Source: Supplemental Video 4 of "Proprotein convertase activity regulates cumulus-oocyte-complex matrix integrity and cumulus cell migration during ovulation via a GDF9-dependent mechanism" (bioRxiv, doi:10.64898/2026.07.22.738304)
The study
The authors isolate cumulus-oocyte complexes (an oocyte surrounded by cumulus cells and their extracellular matrix) from CD-1 mice, mature them in culture, and test what proprotein convertases, a family of protein-cleaving enzymes, do in cumulus cells around the time of ovulation.

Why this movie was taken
It is part of the live imaging used to follow individual cumulus cells in 3D. Top row: control complex. Bottom row: complex treated with PCI, a pan-inhibitor of proprotein convertases, before and during imaging. Left: brightfield. Middle: SPY650-DNA (cyan), which labels DNA and so marks nuclei. Right: computer-tracked cells (Imaris) shown as spots with trailing tracks; the track colour scale is not explained. Confocal stacks spanning about 110 µm were taken roughly every 10 to 11 min; the printed clock (h:min:s) runs from 0 to about 14 h 7 min. Scale bars are drawn but their length is not given.

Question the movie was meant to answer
How do cumulus cells move during culture, and does the movement or the form of the complex differ between control and PCI-treated complexes, and if so when?

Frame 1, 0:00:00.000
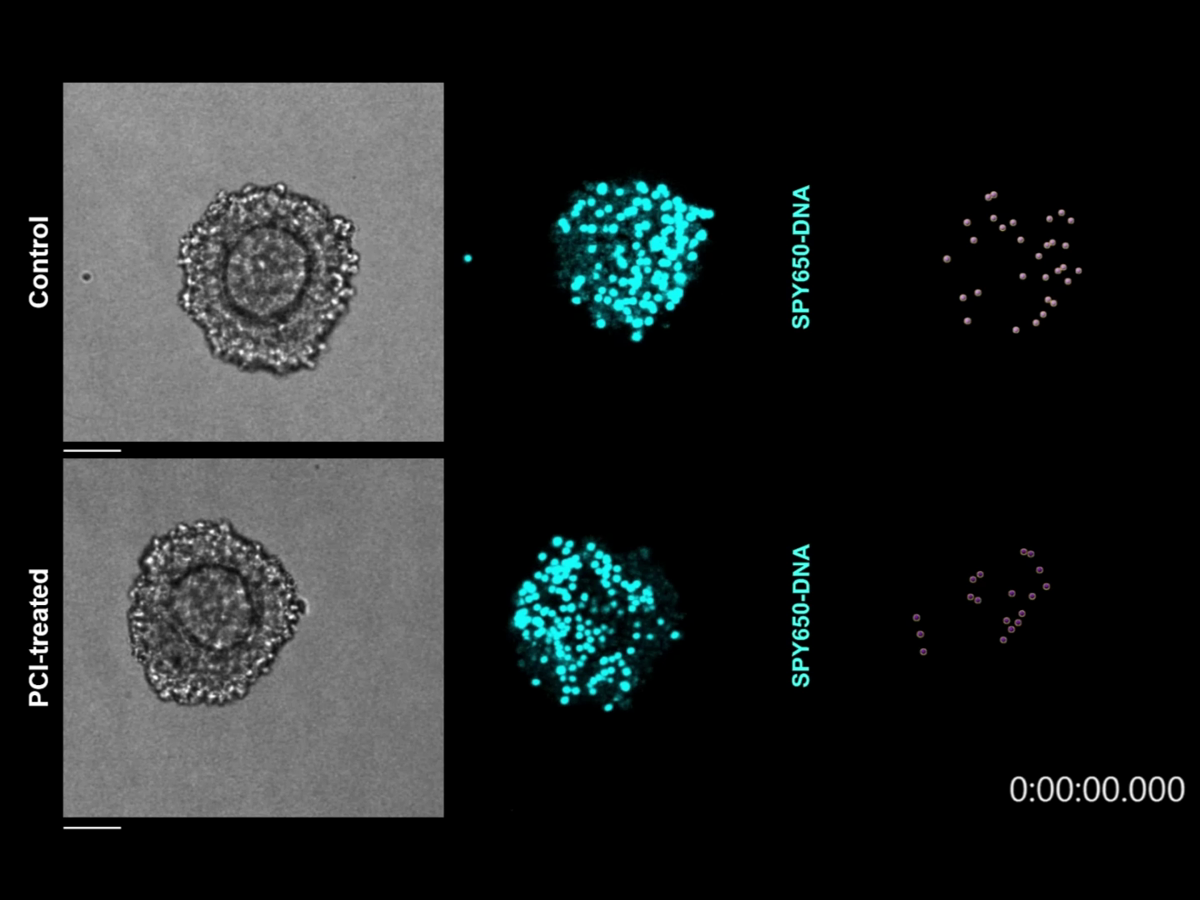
A mouse cumulus-oocyte complex is a single large oocyte inside its zona pellucida, wrapped in layers of somatic cumulus cells. These cells normally feed the oocyte through fine projections that cross the zona and end in gap junctions. From other work, ovulatory signals (EGF-like factors in vivo, usually EGF or FSH in culture) make cumulus cells secrete hyaluronan. Proteins crosslink it into an elastic matrix that pushes the cells apart, which is cumulus expansion, and the cells also become adhesive and motile around ovulation. Proprotein convertases such as furin activate precursors that could serve these steps, including matrix proteases (ADAMTS, membrane-type MMPs), integrin subunits and TGF-β-family ligands. PCI therefore tests whether cumulus cells need this processing to spread or move.

At the start both complexes are compact: the cumulus cells form a tight coat around a central oocyte with a scalloped outer edge, and SPY650-DNA shows closely packed nuclei. The PCI-treated complex is slightly less round but similarly unexpanded, so pretreatment has not visibly disrupted its architecture. Only a subset of cells is tracked, fewer in the PCI-treated complex, and no trails exist yet, so motility cannot be judged. Dim nuclei on one side probably reflect depth or uneven dye uptake.

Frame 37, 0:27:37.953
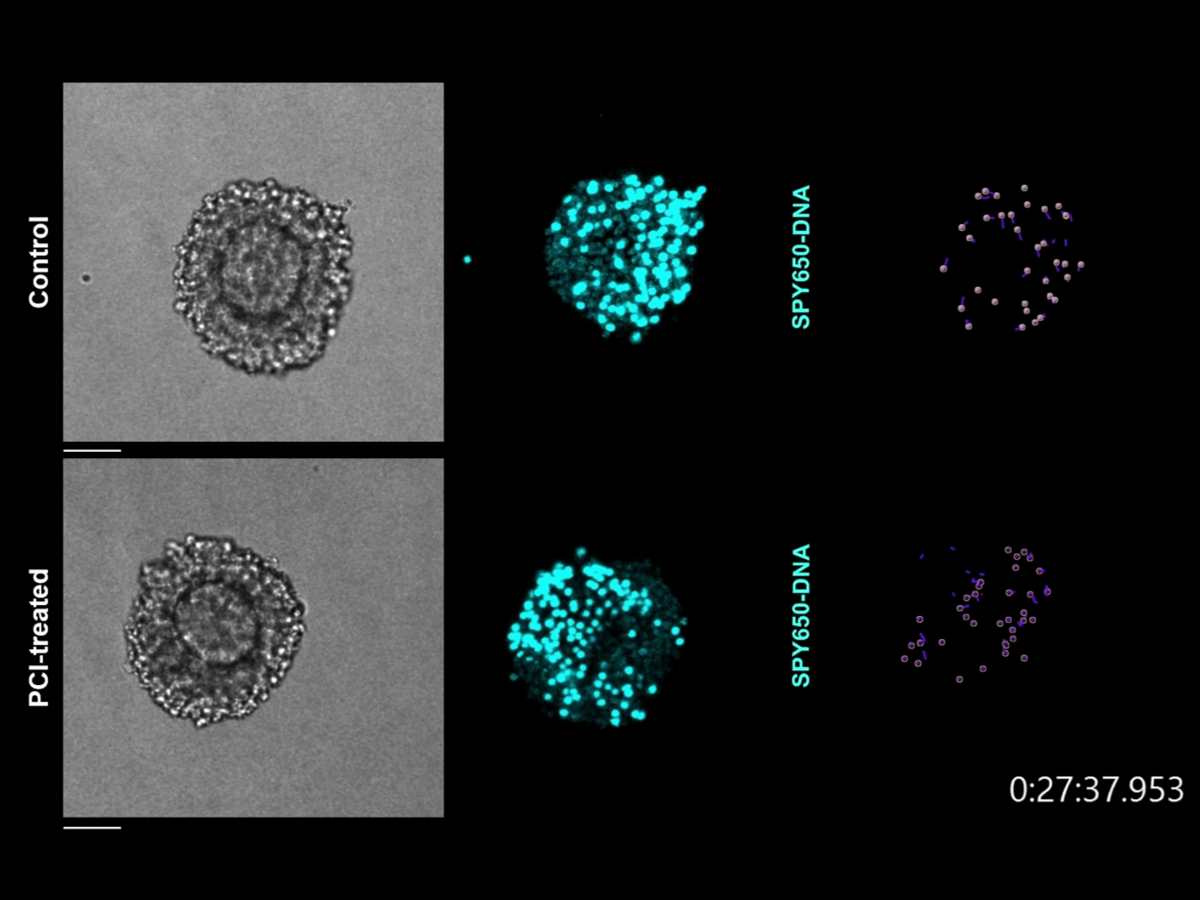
Both complexes are still compact about 28 minutes in, with no visible cumulus expansion: the cells remain packed around the oocyte and nuclear spacing has not clearly widened. That fits the biology, since making and crosslinking enough hyaluronan to separate the cells usually takes hours.

The first displacements look largely collective. In the control, short tracks run in opposite directions on opposite flanks, suggesting that the coat is turning as a unit, with cells still coupled to one another and to the oocyte. The PCI-treated complex shifts and becomes rounder, its pointed side flattening as its nuclei rearrange. Rolling or settling in the dish probably explains much of this, although local cell rearrangement could contribute. These tracks therefore do not yet demonstrate individual crawling or a PCI effect on motility.

The PCI-treated complex now has many more tracked cells, so its lower initial count reflected tracking coverage rather than fewer cells.

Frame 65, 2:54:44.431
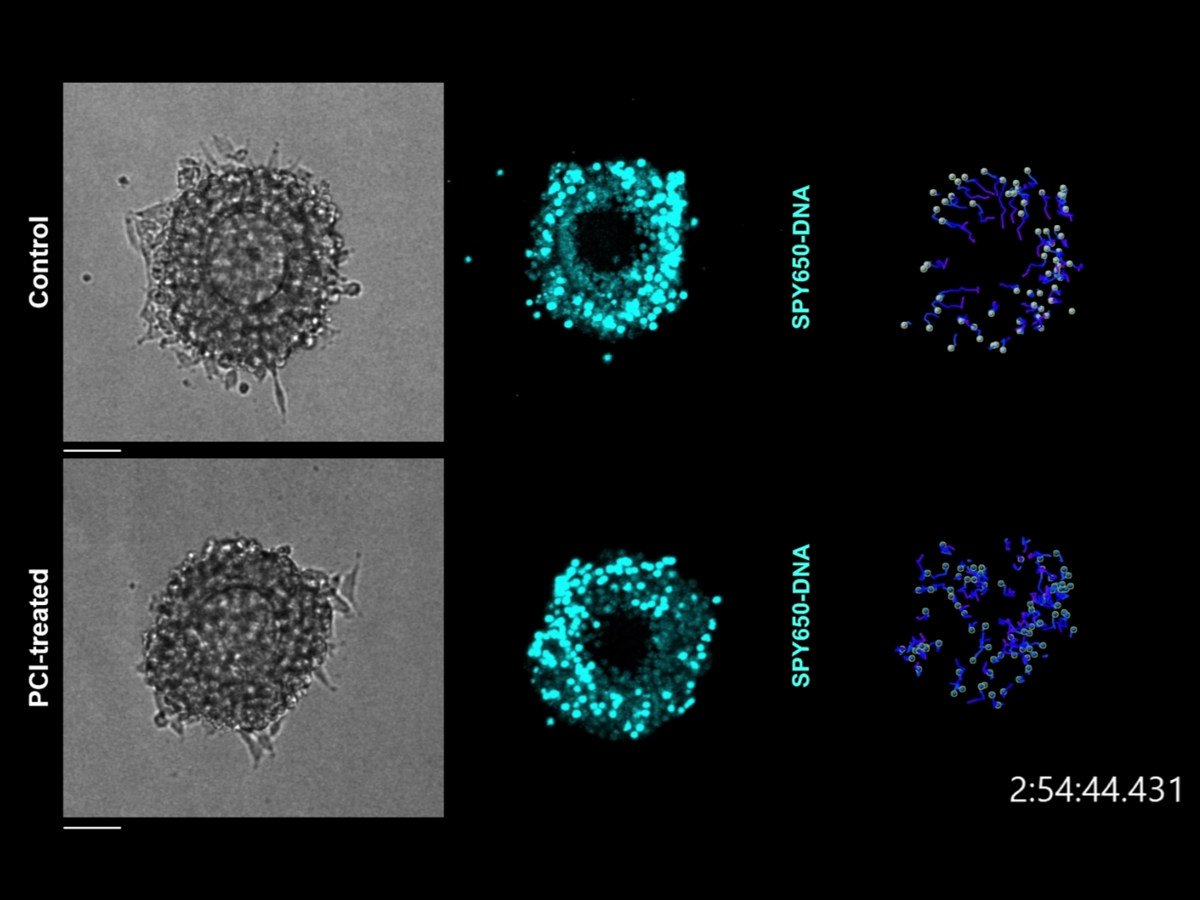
Cumulus cells at the edge of both complexes have switched from a compact, rounded coat to active protrusion. In the control, thin spikes and triangular processes appear by about 1 h 39 min and are widespread by 2 h 54 min. The PCI-treated cells start only slightly later, with one clear elongated process by 2 h 09 min, and remain fewer and more localized. Such shapes imply actin-driven extension and probably integrin adhesion to the dish. PCI therefore has not blocked this initial step, and one complex per condition cannot establish a delay.

Nuclei have also cleared from over the oocyte in both SPY650-DNA views, by about 1 h 54 min in the control and 2 h 24 min with PCI, leaving a ring. Many control tracks point outward from this region, whereas PCI-treated tracks are shorter and more tangled. Cells may be crawling off the oocyte's pole, though settling and flattening of the coat could contribute. The control no longer turns as a unit. The area spanned by the nuclei has already grown by roughly a quarter in the control and a fifth with PCI since 28 minutes, an early loosening or flattening that still leaves both masses dense.

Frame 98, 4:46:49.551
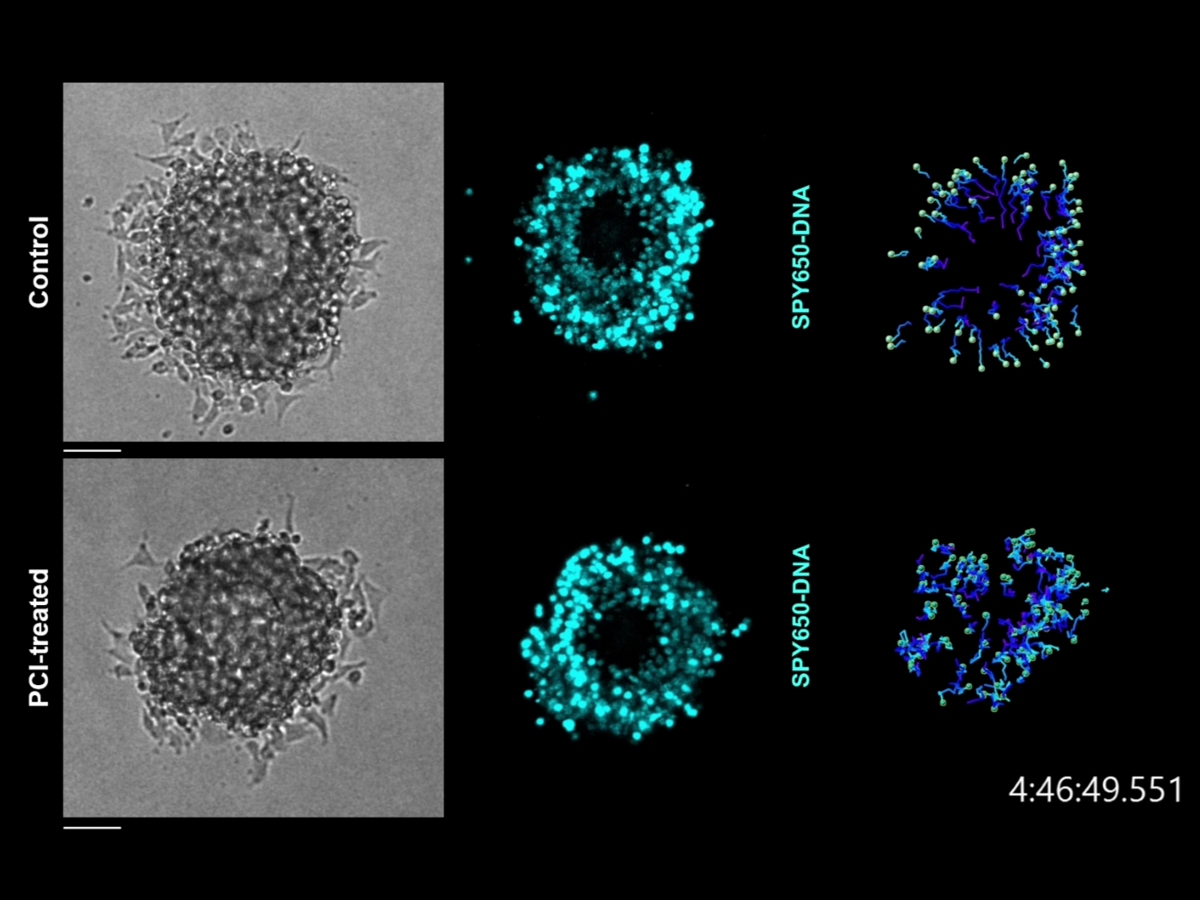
Control cumulus cells are now moving outward on all sides, and more directly than the PCI-treated cells. They form a nearly continuous fringe of spindle-shaped and triangular protrusive cells. Their SPY650-DNA ring widens gradually, and tracked cells leave the oocyte along fairly straight paths. Opposite flanks move apart, so drift of the whole complex cannot explain this. Since 2 h 54 min, nuclei have moved outward by about 12% of their distance from the centre. Persistent crawling, early matrix swelling and flattening of the coat onto the dish could all contribute.

PCI-treated cells are also protruding at more sites, and a few nuclei leave one flank from about 4 h. Their nuclear ring widens too, but nuclei have moved outward by only about 6–8% and in less consistent directions, so many tracks remain short, kinked and variably oriented. PCI has therefore spared protrusion and loosening, but outward displacement is slower here. Possibly, unprocessed integrins or matrix proteases limit traction or release from neighbours, or the matrix swells less; these frames cannot separate those mechanisms.

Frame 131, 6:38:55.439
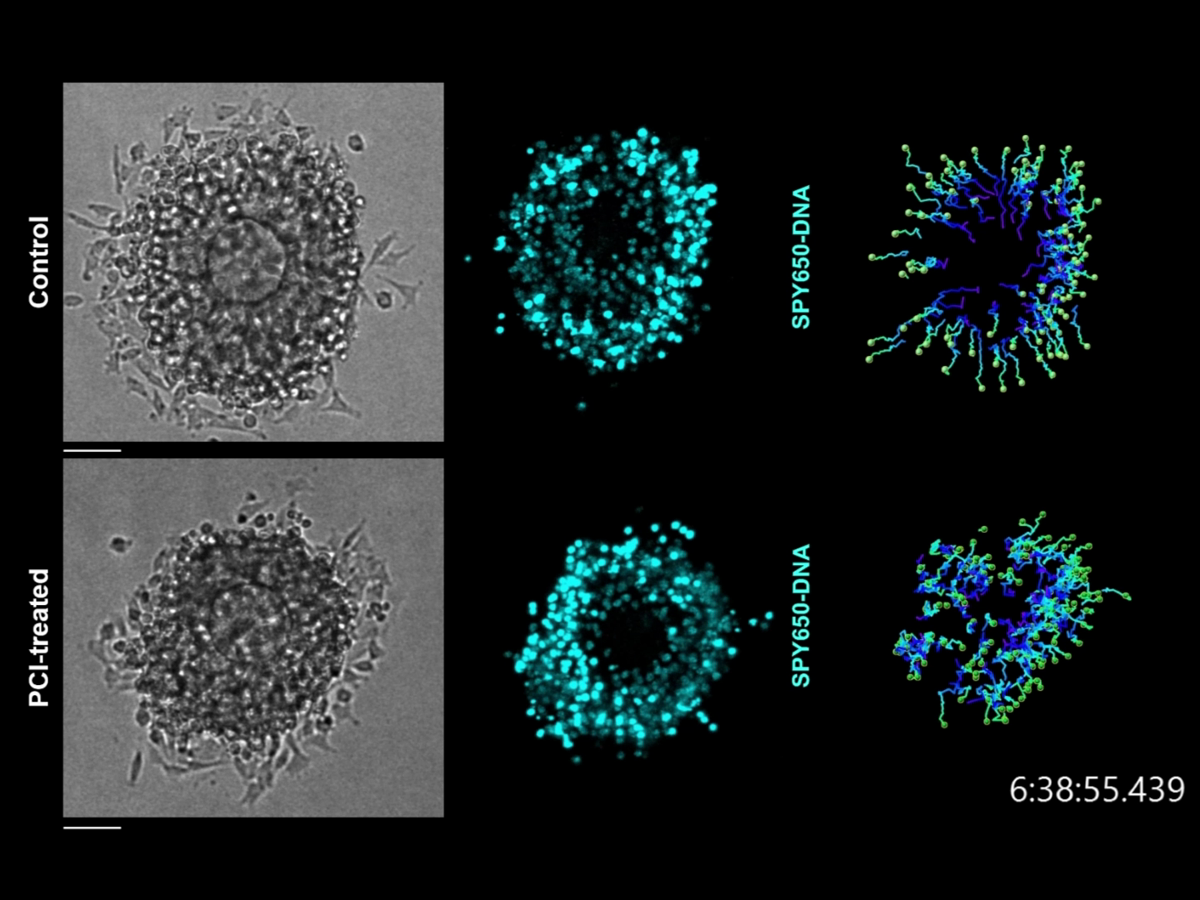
The control coat is now loosening through its whole thickness, which suggests that matrix swelling is adding to the crawling at its edge. SPY650-DNA nuclei keep moving outward at the pace of the previous two hours, inner ones included, and the oocyte's outline becomes clear as the cells around it thin out or shift. Tracks lengthen radially on nearly every side. At one flank, spindle-shaped cells pull ahead until only thin strands join them to the coat, as expected if adhesive traction is stretching and breaking cell contacts. One of these cells rounds up by about 6 h 18 min, perhaps through lost adhesion or entry into division.

PCI-treated cells are catching up: more protrude, the nuclear ring enlarges, and over this interval nuclei move outward by about 10% of their distance from the centre, close to the control's 12%. Tracks on one flank run outward. The opposite side remains kinked and clustered, around a sharp central gap, partly because the trails still carry the earlier, less directed steps. PCI in this complex thus looks more like a delay of outward dispersal than a block.

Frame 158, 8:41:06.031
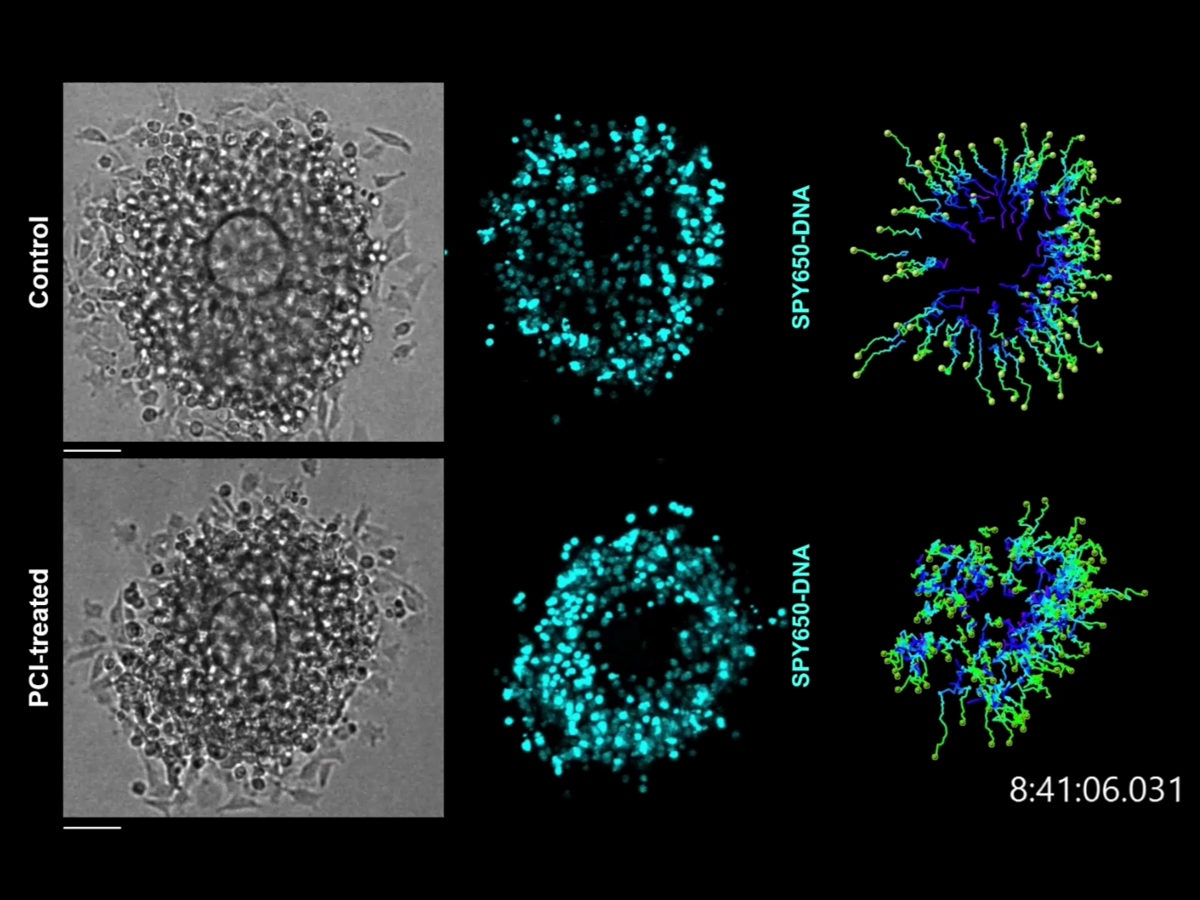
The PCI-treated coat now spreads outward at least as fast as the control. Between 6 h 39 min and 8 h 41 min its nuclei move outward by about 13% of their distance from the centre, against about 11% in the control, and their directions are just as radial. Its tracks still look kinked and clustered, especially on one flank, but this interval's steps mostly point outward; much of the tangle is the record of earlier movement. Its ring and central gap widen, and rounded cells protrude from its margin. This favours a late start over a lasting defect in outward movement, and it argues that PCI has left the swelling process working.

In the control, cumulus cells keep moving outward on fairly straight, radial paths. The SPY650-DNA nuclei become sparser, and the oocyte's boundary stands out clearly in brightfield. Rounded cells of the main coat advance into the fringe of spindle-shaped crawlers, which fits a swelling hyaluronan matrix carrying cells outward behind those already crawling on the dish. Matrix is not labelled, so its part in either coat is inferred.

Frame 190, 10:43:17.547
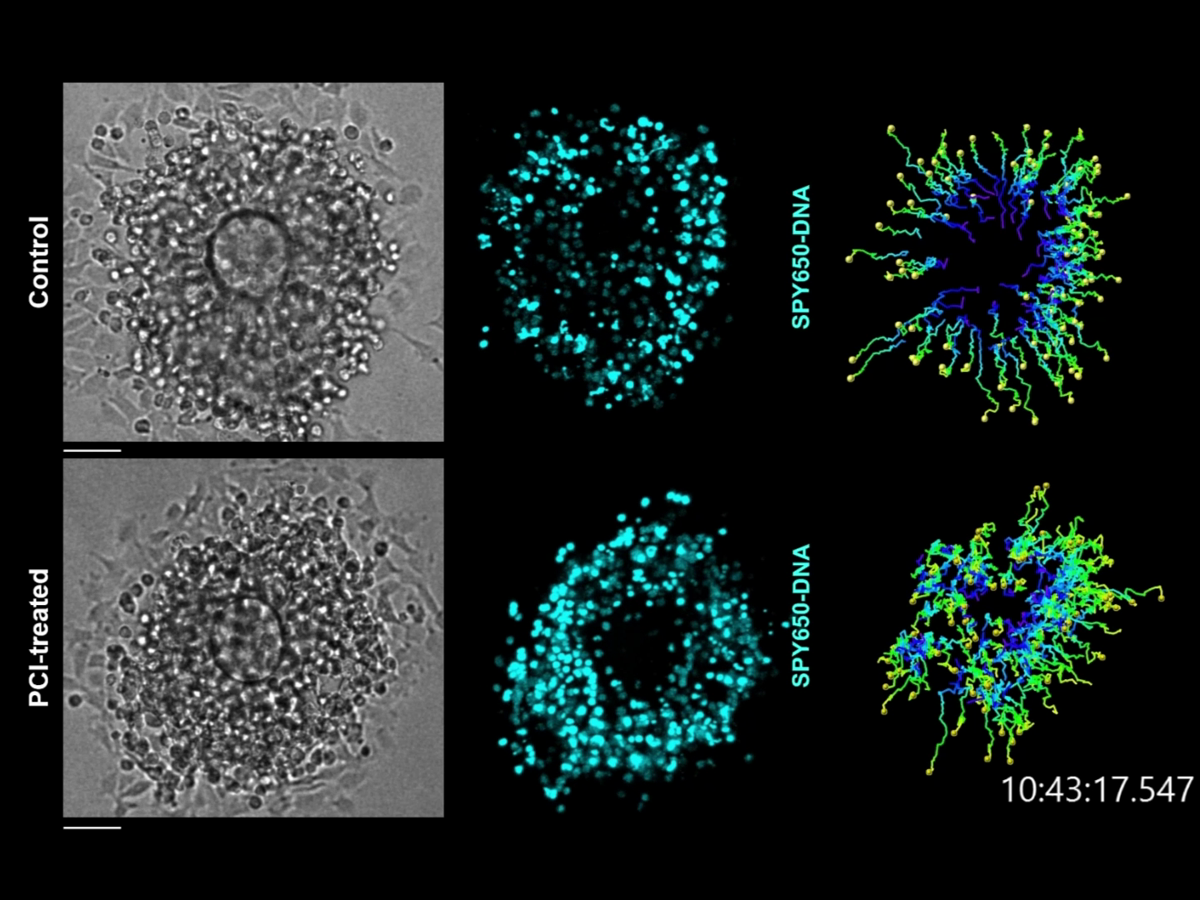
Outward movement drops sharply in the control, to about a third of its earlier pace, while the PCI-treated complex slows less and now spreads two to three times as fast as the control. Control tracks lengthen only slightly and stay radial, and the SPY650-DNA nuclei spread a little farther apart. The coat may be nearing the limit set by its matrix supply and crosslinking. Beyond the coat, crawlers flatten and overlap into a broader fringe, especially on one flank.

In the PCI-treated complex, the nuclear ring enlarges, the oocyte's outline becomes clearer, and flattened cells spread outside a margin of rounded ones. Its nuclei are still moving outward on average, so its expansion seems to run behind the control's. From about 10 h 23 min a clear gap opens among the rounded cells of one flank, the first local break in this coat; nothing similar appears in the control. It could mean uneven swelling, weak cohesion or traction by adherent cells.

In both complexes few labelled nuclei match the flat fringe. The tracks therefore probably report mainly expansion of the coat, and say little about crawling on the dish.

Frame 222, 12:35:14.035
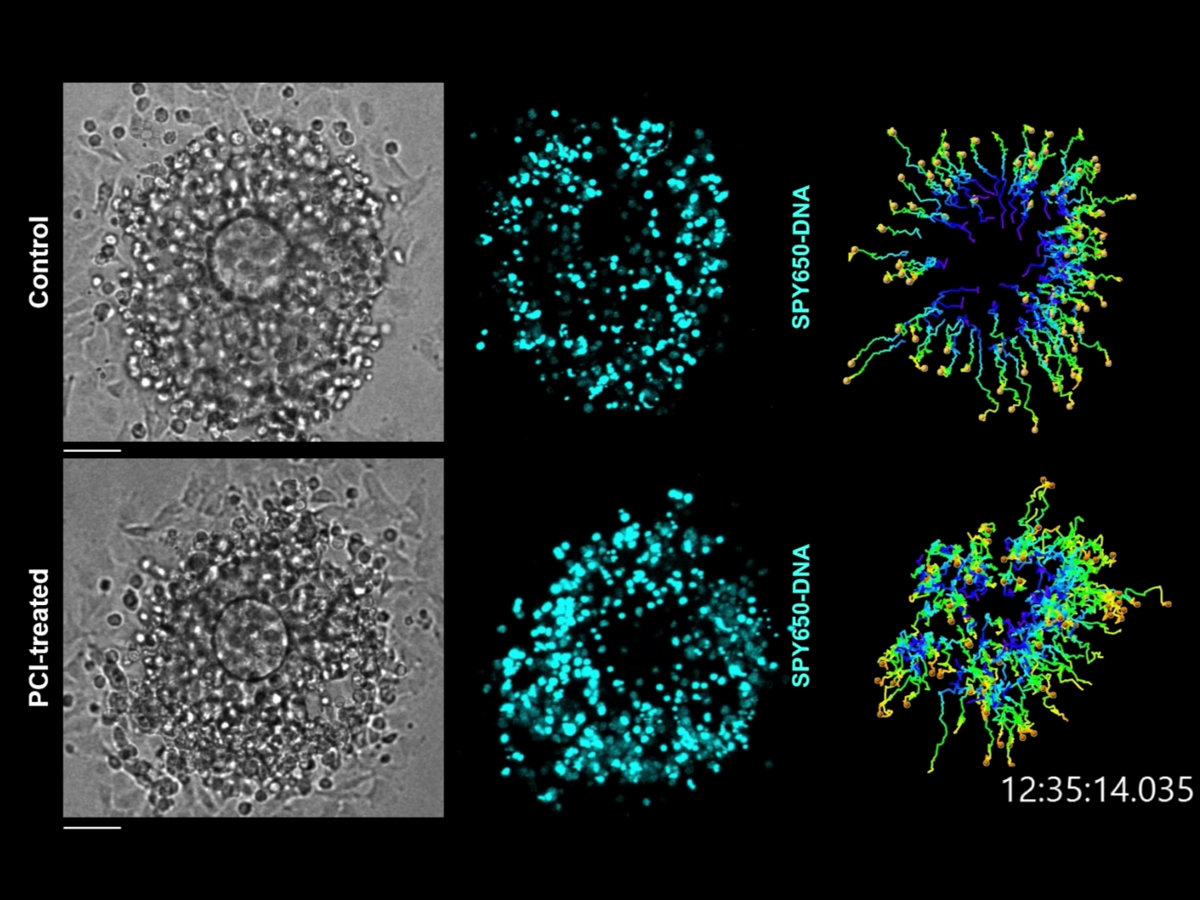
The control coat has almost reached a plateau: over nearly two hours its nuclei move outward by only about 1%, its tracks keep their radial layout, and SPY650-DNA spacing barely changes. Its rounded cells stay evenly spaced in a coherent mass around the oocyte, as expected if a crosslinked hyaluronan matrix has finished most of its swelling and now holds them in place.

The PCI-treated coat keeps loosening, though more slowly, with about 4% further outward movement, and it is losing its continuity. The gap on one flank stays open and widens, a second opens near the upper pole by about 12 h 15 min, and rounded cells part from the mass along another side. Its margin becomes ragged, and nuclei scatter along the once-sharp inner border while others remain clustered. Its tracks gain mostly short ends, part outward and part local rearrangement. Possibly the matrix is becoming less cohesive, or cells release from neighbours patchily while those on the dish pull. Small bright DNA fragments and irregular nuclei are visible in both coats, so they do not point to cell death specific to PCI.

